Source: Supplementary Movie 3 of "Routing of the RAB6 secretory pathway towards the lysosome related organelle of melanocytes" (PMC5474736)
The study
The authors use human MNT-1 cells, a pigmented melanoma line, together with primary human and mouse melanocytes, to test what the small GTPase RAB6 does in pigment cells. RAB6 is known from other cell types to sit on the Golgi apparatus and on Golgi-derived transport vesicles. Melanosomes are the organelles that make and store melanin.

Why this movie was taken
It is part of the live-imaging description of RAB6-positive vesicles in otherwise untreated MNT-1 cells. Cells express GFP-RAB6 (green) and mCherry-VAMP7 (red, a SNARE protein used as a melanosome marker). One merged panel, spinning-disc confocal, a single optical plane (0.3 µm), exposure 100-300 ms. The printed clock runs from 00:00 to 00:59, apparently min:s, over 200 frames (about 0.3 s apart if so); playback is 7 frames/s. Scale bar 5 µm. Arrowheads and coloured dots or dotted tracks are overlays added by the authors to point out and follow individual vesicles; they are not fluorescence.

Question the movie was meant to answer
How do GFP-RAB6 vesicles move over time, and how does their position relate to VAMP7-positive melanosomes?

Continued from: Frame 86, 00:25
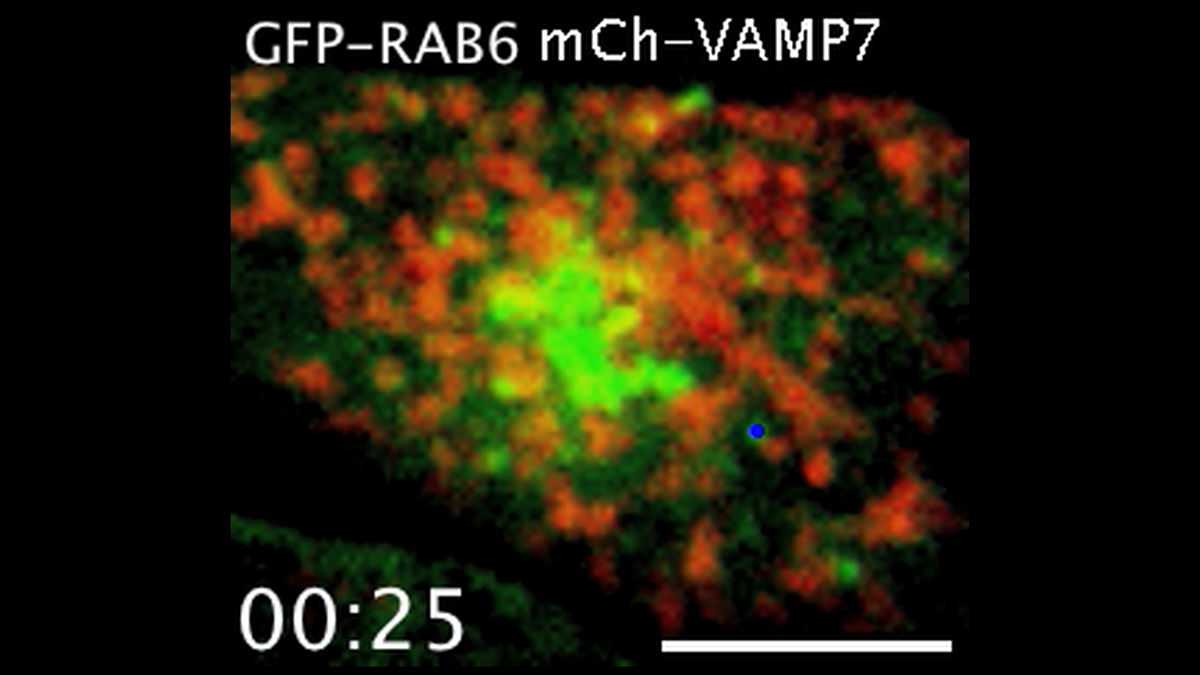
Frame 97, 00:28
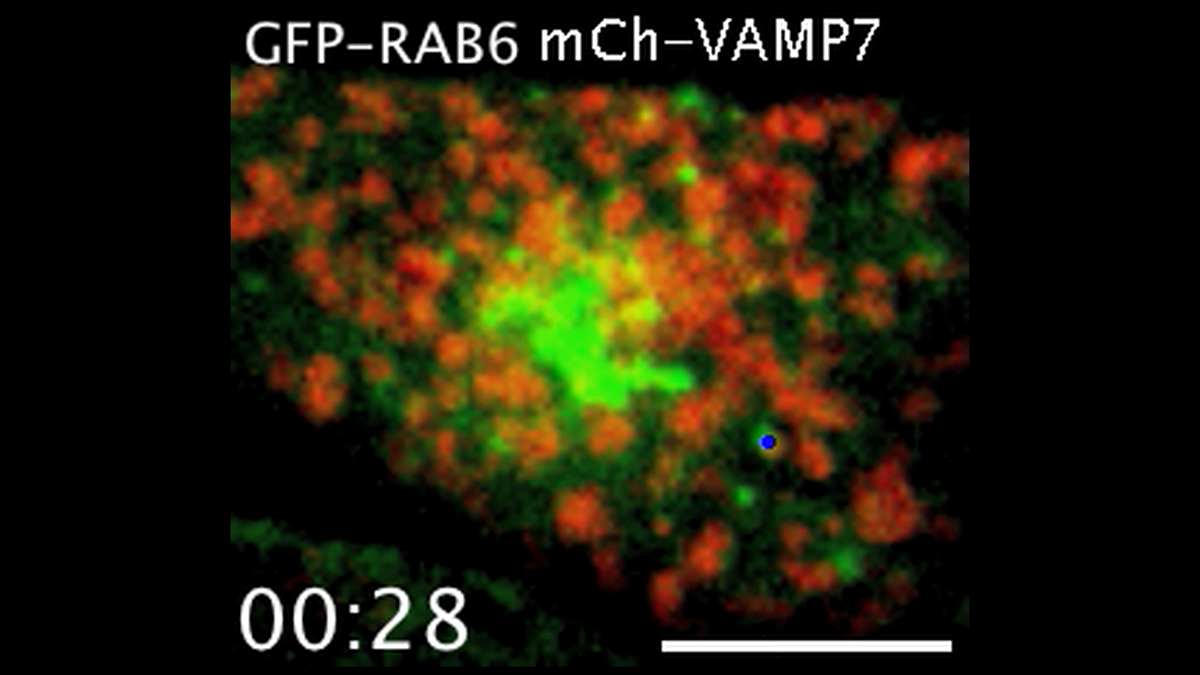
RAB6 carriers also pause where no melanosome is obvious, so a stall alone is not evidence of tethering to one. About a second in, a RAB6 spot comes into view in a VAMP7-poor gap, about 1 µm from the first tracked carrier, then holds within roughly 0.2 µm. It may have risen into focus; disengaged motors or cytoskeletal crowding could hold it. The tracked carrier itself wobbles within about 0.3 µm beside VAMP7 organelles.

Between the Golgi and the cell edge, another RAB6 spot first overlaps VAMP7, then separates and moves about 0.6 µm outward in just over a second. This is another contact without commitment, with the motion probably motor-assisted.

At the cell edge, the parked RAB6 patch loses its rod shape, spreads and dims over the last second. Fusion with the plasma membrane would do this, but so would slight defocus. The carrier that had reached a VAMP7 cluster dims but does not disappear: it slips about half a micrometre around the cluster and then stays against its Golgi-facing side, which makes tethering or trapping there more likely than fusion.

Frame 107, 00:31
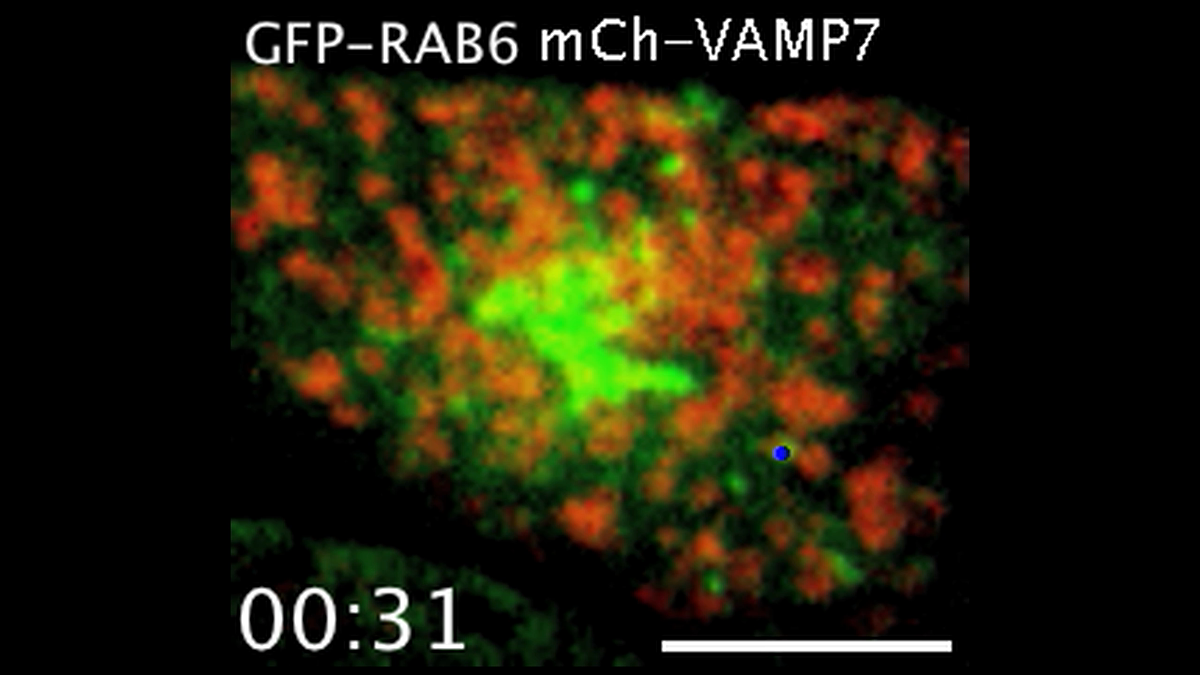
RAB6 carriers mostly hold position in this interval, while VAMP7 organelles rearrange around some of them. Beside the Golgi, one VAMP7 cluster extends from about 1.2 to nearly 2 µm, mostly within the first second, while the RAB6 carrier that had reached it lingers on its Golgi-facing side. Melanosomes in other studies form VAMP7-containing recycling tubules, but this arm is almost organelle-wide, so neighbouring organelles lining up is more likely. In the last half second, a stretched RAB6 carrier appears outside this cluster and moves almost 1 µm along it toward the Golgi, fast enough to suggest a motor.

The carrier that had moved outward past VAMP7 now drifts only about 0.3 µm in three seconds, as tethering or crowding would predict. Another RAB6 spot appears among VAMP7 organelles near the cell margin and stays there for about two seconds. The first tracked carrier creeps about 0.3 µm toward a VAMP7 organelle.

At the cell edge, RAB6 brightens again and elongates, partly as a second spot appears alongside, so the earlier dimming was probably defocus rather than completed fusion. Late on, a bright RAB6 spot moves out from the Golgi's upper lobe to about 1 µm beyond it, close to where the trailing process formed earlier.

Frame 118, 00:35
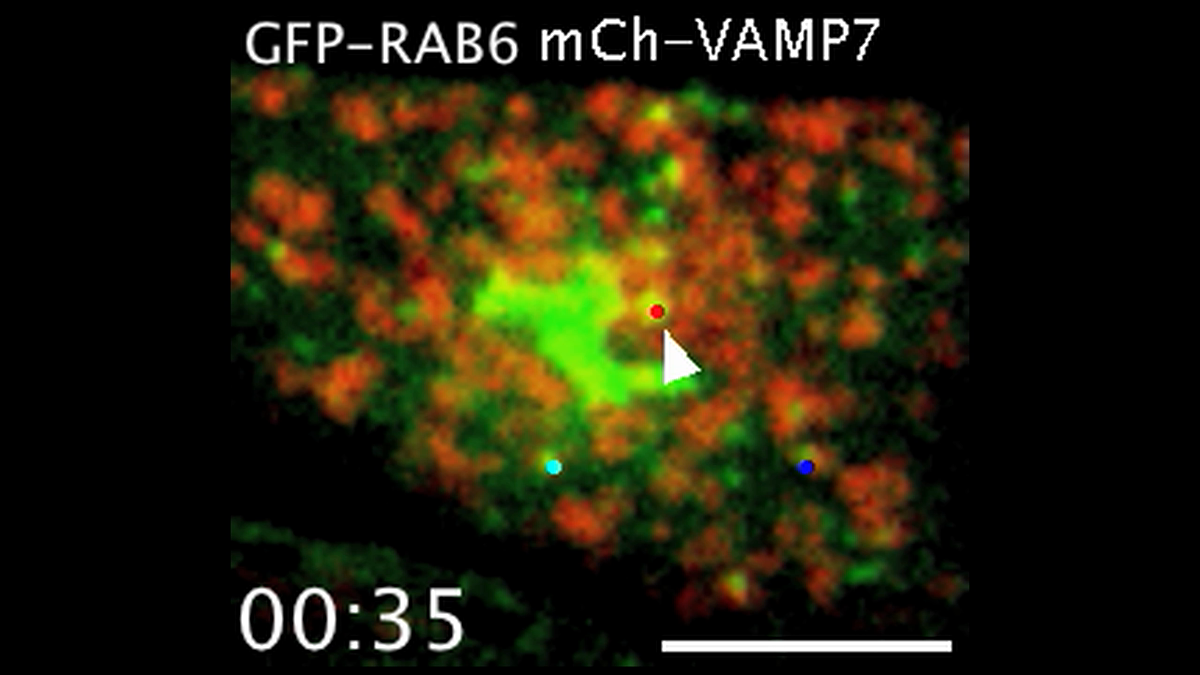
The Golgi releases RAB6 membrane in more than one direction and probably receives some back. A newly marked carrier starts at the Golgi's lower flank, covers about 1.5 µm outward in roughly 0.6 s, then slows abruptly between VAMP7 organelles. That speed and direction fit kinesin on a microtubule. Another leaves the Golgi's concave side more slowly, moving about 1 µm in a second into crowded VAMP7 territory. Neither budding event is resolved.

On the opposite side, the stretched carrier continues inward past the VAMP7 cluster and meets the Golgi, forming a tapering process about 1 µm long for over a second. The process is then lost, leaving a RAB6 spot within the cluster. Merger with the Golgi fits the inward approach, though contact followed by separation could look alike.

The first tracked carrier moves about 0.5 µm to a VAMP7 organelle in under a second and stays for over two seconds, and a far-side RAB6 spot likewise lingers at another; both are tethering candidates. The new carrier beyond the Golgi's upper lobe creeps about 0.3 µm farther out, then abruptly dims, so its departure remains unproven.

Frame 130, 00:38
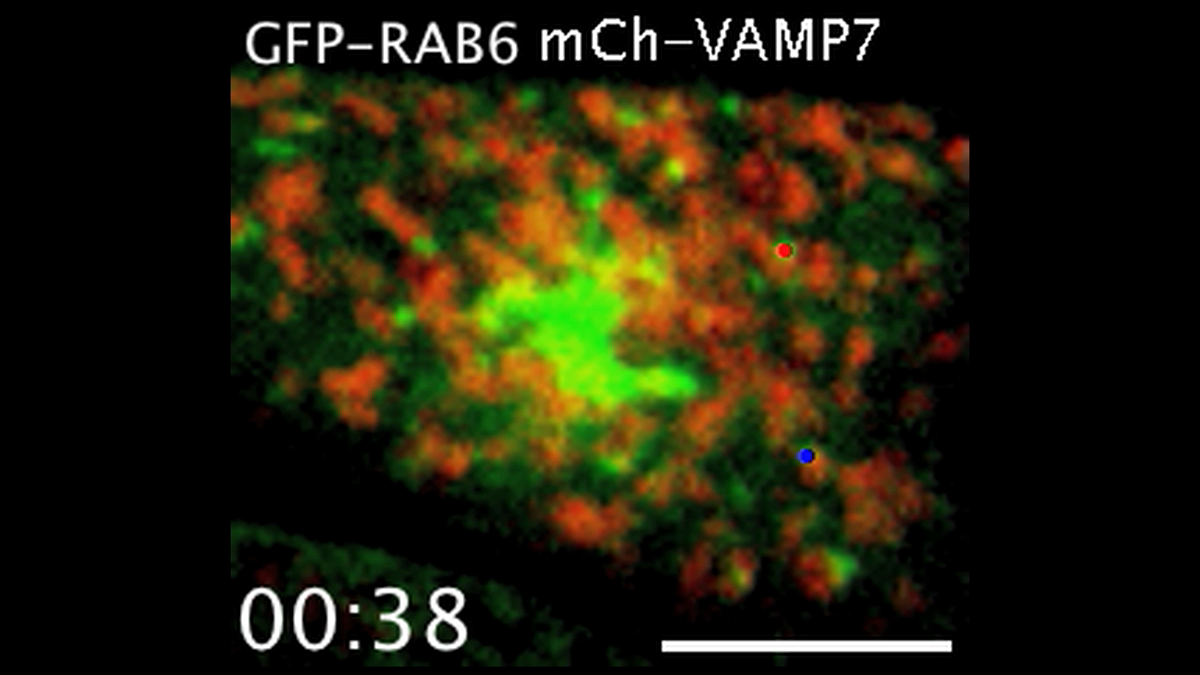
RAB6 carriers now leave the Golgi region in several directions at once, and their speeds differ. The clearest run is unmarked: an elongated RAB6 carrier, if it is one vesicle throughout, moves about 4 µm in roughly two seconds from beyond the Golgi toward the far end of the cell. Its nearly straight course at about 2 µm/s, past VAMP7 organelles without stopping, fits a microtubule motor, probably kinesin.

The carrier from the Golgi's concave side nets about 2.4 µm in three seconds. It jumps almost 1 µm, then advances in smaller steps and slows beside VAMP7 organelles, as expected if crowding or brief contacts interrupt motor pulling.

The carrier from the Golgi's lower flank pauses, moves nearly 1 µm to the cell edge in about half a second, then is no longer tracked. Fusion with the plasma membrane is possible, but no spreading RAB6 signal separates it from loss of focus. The first tracked carrier shifts only about 0.2 µm beside its VAMP7 organelle, strengthening the case for tethering.

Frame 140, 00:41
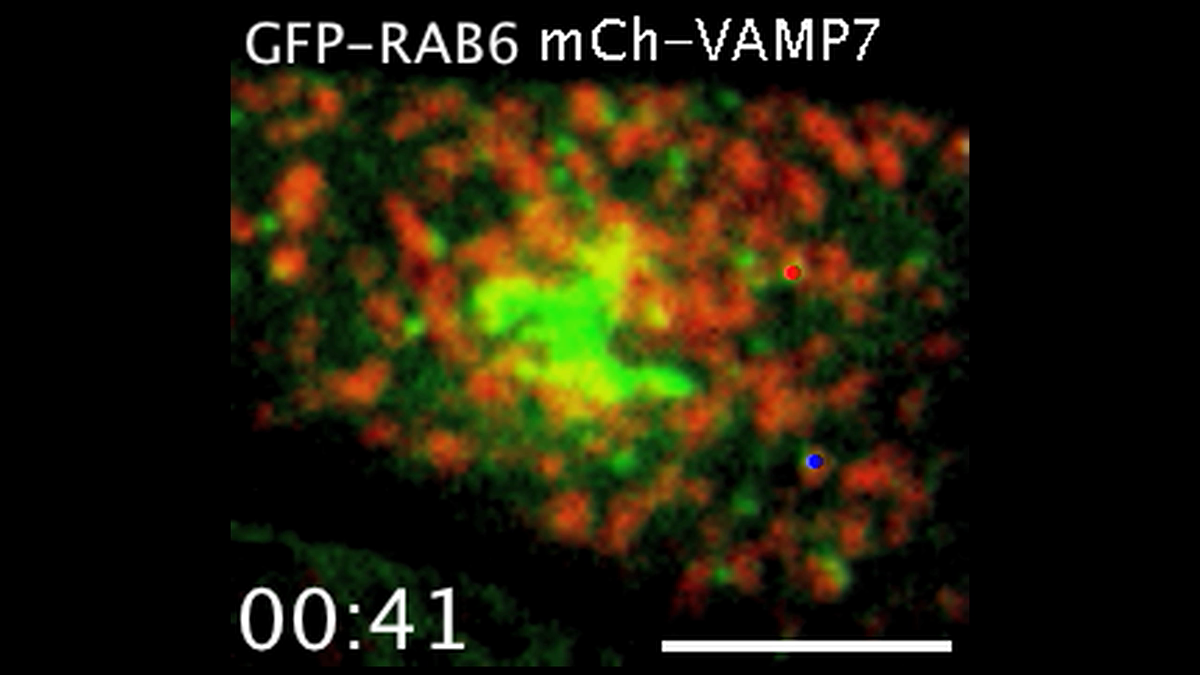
A further RAB6 carrier leaves the Golgi region on nearly the course of the one that left the concave side. It stays near the Golgi border for about a second, then moves 1.2 µm outward past VAMP7 organelles in under two seconds, ending about 0.8 µm behind its predecessor. Its steady direction at roughly 0.7 µm/s suggests kinesin, and two carriers probably share one microtubule or parallel tracks. At the upper lobe, RAB6 membrane again reaches outward from the site that formed earlier protrusions: its bright tip advances about 0.5 µm while a thin strand joins it to the Golgi. Repeated use of one site fits the Golgi exit hotspots described for RAB6 in HeLa cells (PMC5665954).

The predecessor has stopped, wobbling within about 0.4 µm beside VAMP7 organelles. The first tracked carrier drifts about 0.4 µm outward and partly back, apparently with the VAMP7 organelle beside it. Across the Golgi, another RAB6 spot also appears to follow a rod-shaped VAMP7 organelle as it shifts. Moving together is better evidence of tethering than lingering.

Conversely, a RAB6 spot nearer the upper cell edge holds its place while overlapping VAMP7 signal separates from it, so something other than that melanosome probably held it.

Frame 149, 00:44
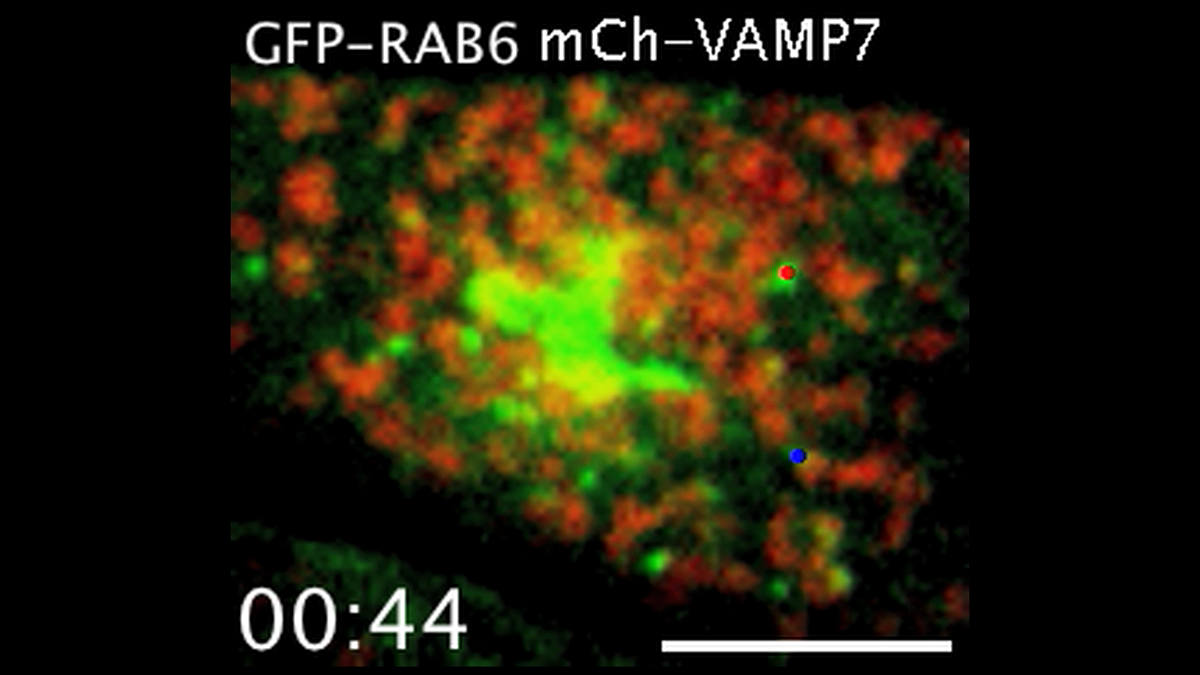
RAB6 carriers are testing several melanosomes, and one contact I thought was a tether has loosened. The RAB6 spot that followed the rod-shaped VAMP7 organelle hugs it for about a second, then separates slightly and dims as the rod shortens and bends. Overlap at the organelle's tip at the end could be renewed contact, so any tether was weak or brief.

On the far side, another RAB6 spot slides about 0.8 µm past a VAMP7 organelle and stops beyond it. A dim neighbour does the opposite, moving about 1 µm within roughly a second to end against a VAMP7 organelle. That speed suggests a motor, but the arrival is too recent to call docking.

RAB6 membrane also extends about 0.6 µm from the Golgi's lower flank, then stalls, possibly a budding carrier. The two marked carriers net no more than 0.3 µm. The follower is no longer distinct from its predecessor, so they may have met, though fusion between them is not shown.

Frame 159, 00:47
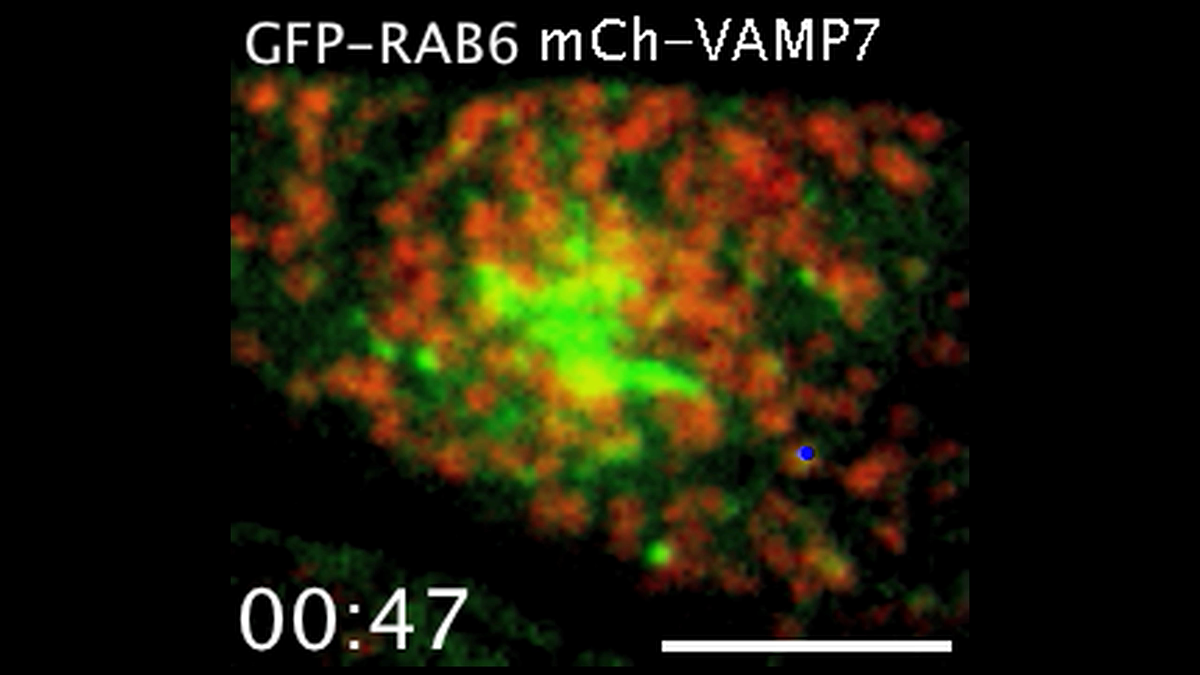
The marked RAB6 carrier from the Golgi's concave side resumes travel and reaches a VAMP7 cluster. It crosses about 1.2 µm of VAMP7-poor cytoplasm in roughly a second, fastest at first, then holds at the cluster's near edge until the authors stop marking it. RAB6 left at the starting point later moves outward about half a micrometre, so this is probably the follower, now distinct again; their meeting was not a lasting fusion. By the end a RAB6 streak reaches the cluster's edge, as expected from docking, but its persistence gives no evidence of completed fusion.

On the opposite side, a RAB6 spot leaves the Golgi's flank, moves almost 1 µm outward in 1.5 s and stops about 0.7 µm from one already parked near VAMP7 organelles. Dimmer spots briefly extend the pair into a curved chain, suggesting carriers sharing a track or a beaded tubule.

VAMP7 organelles nearby align into a narrow chain over 2 µm long, by crowding along a track or, less certainly, by tubulation. The first tracked carrier stays beside its VAMP7 organelle, still fitting tethering. On the isolated peripheral VAMP7 organelle, the long-held RAB6 signal now overlaps it for much of the interval; docking fits, but overlap in depth could look the same.

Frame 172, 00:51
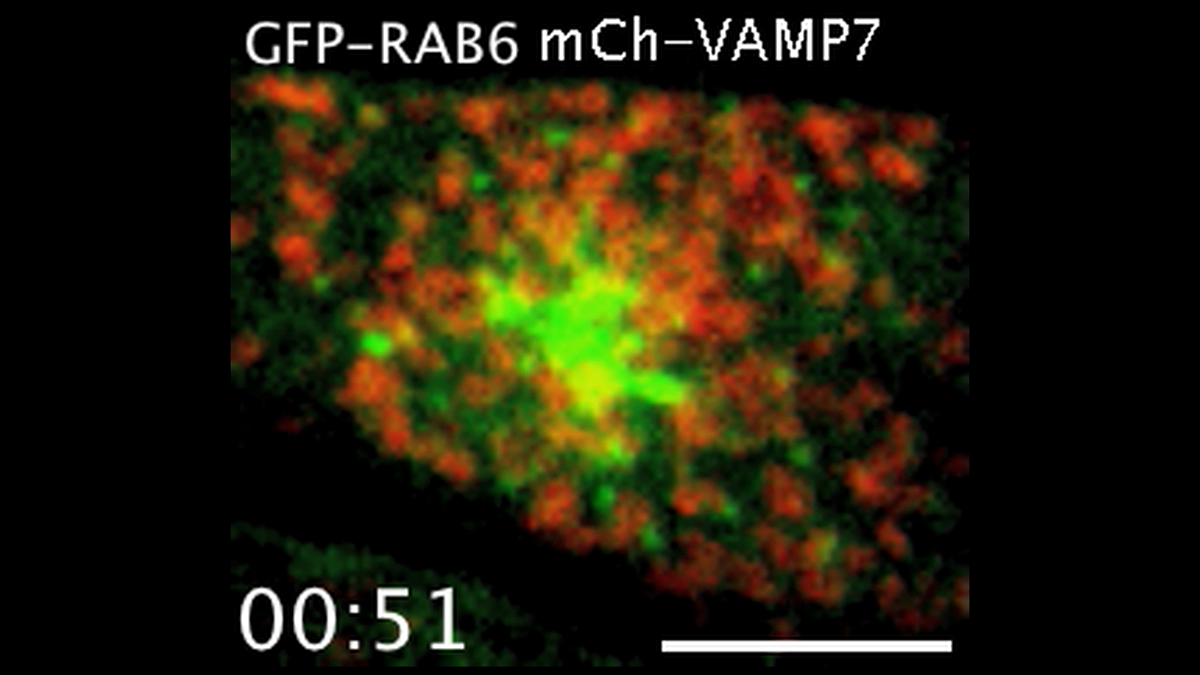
The RAB6 carrier that reached the far VAMP7 cluster now gives a stronger docking candidate. Its streak stays at the cluster's edge for about a second, then overlaps a VAMP7 organelle as the separate RAB6 signal dwindles; some overlap remains at the end. Docking followed by membrane fusion could do this, but overlap in depth plus a focus change cannot be excluded. The long-held RAB6 spot and its isolated peripheral VAMP7 organelle shift nearly 1 µm together within about a second and leave view side by side, which fits a physical link.

Across the Golgi, the paired RAB6 spots close their 0.7 µm gap, becoming one rod that later rounds up beside VAMP7. They may have bunched at an obstacle or joined, though one could instead have dimmed.

At the lower cell edge, a bright RAB6 spot holds for almost three seconds, then dims to about half, stretches and shifts about 0.4 µm inward to a VAMP7 organelle. Its survival argues against complete exocytosis; splitting or slight defocus could explain the dimming. The first tracked carrier barely moves until marking ends; a dim RAB6 spot remains nearby.

The VAMP7 chain breaks into separate organelles, favouring temporary alignment over a continuous tubule.

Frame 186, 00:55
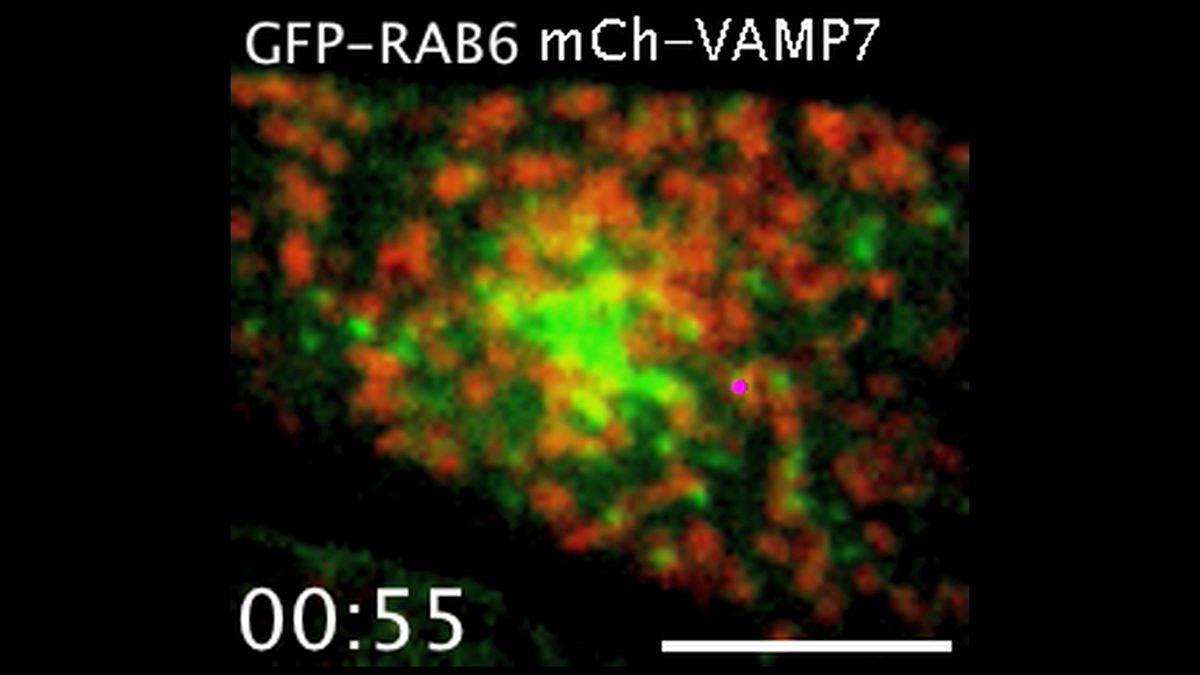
The RAB6 rod beside VAMP7 on the far side comes apart, so the merger I considered was not lasting fusion. It stays compact for about two seconds, elongates, then separates into two spots that end about 0.9 µm apart, one farther out and the other, dimmer, toward the Golgi. Two carriers bunched at an obstacle and then parting fits best, though opposing motors could also have pulled one membrane in two. At the lower cell edge, the surviving RAB6 patch likewise divides after stretching along a VAMP7 organelle: one part moves nearly 0.8 µm inward in 1.5 s to another VAMP7 organelle, while the dimmer part stays near the edge.

On the opposite side, a newly marked RAB6 carrier moves about 1 µm outward from just beyond the Golgi's arm, at roughly 0.7 µm/s before probably slowing, and ends at a VAMP7 cluster. This resembles motor-driven departure, but the arrival is too recent to call docking. The arm itself dims and thins, which could reflect membrane loss or defocus.

Another RAB6 spot holds within about 0.4 µm for over two seconds in VAMP7-poor cytoplasm, again showing that pausing does not require a melanosome.

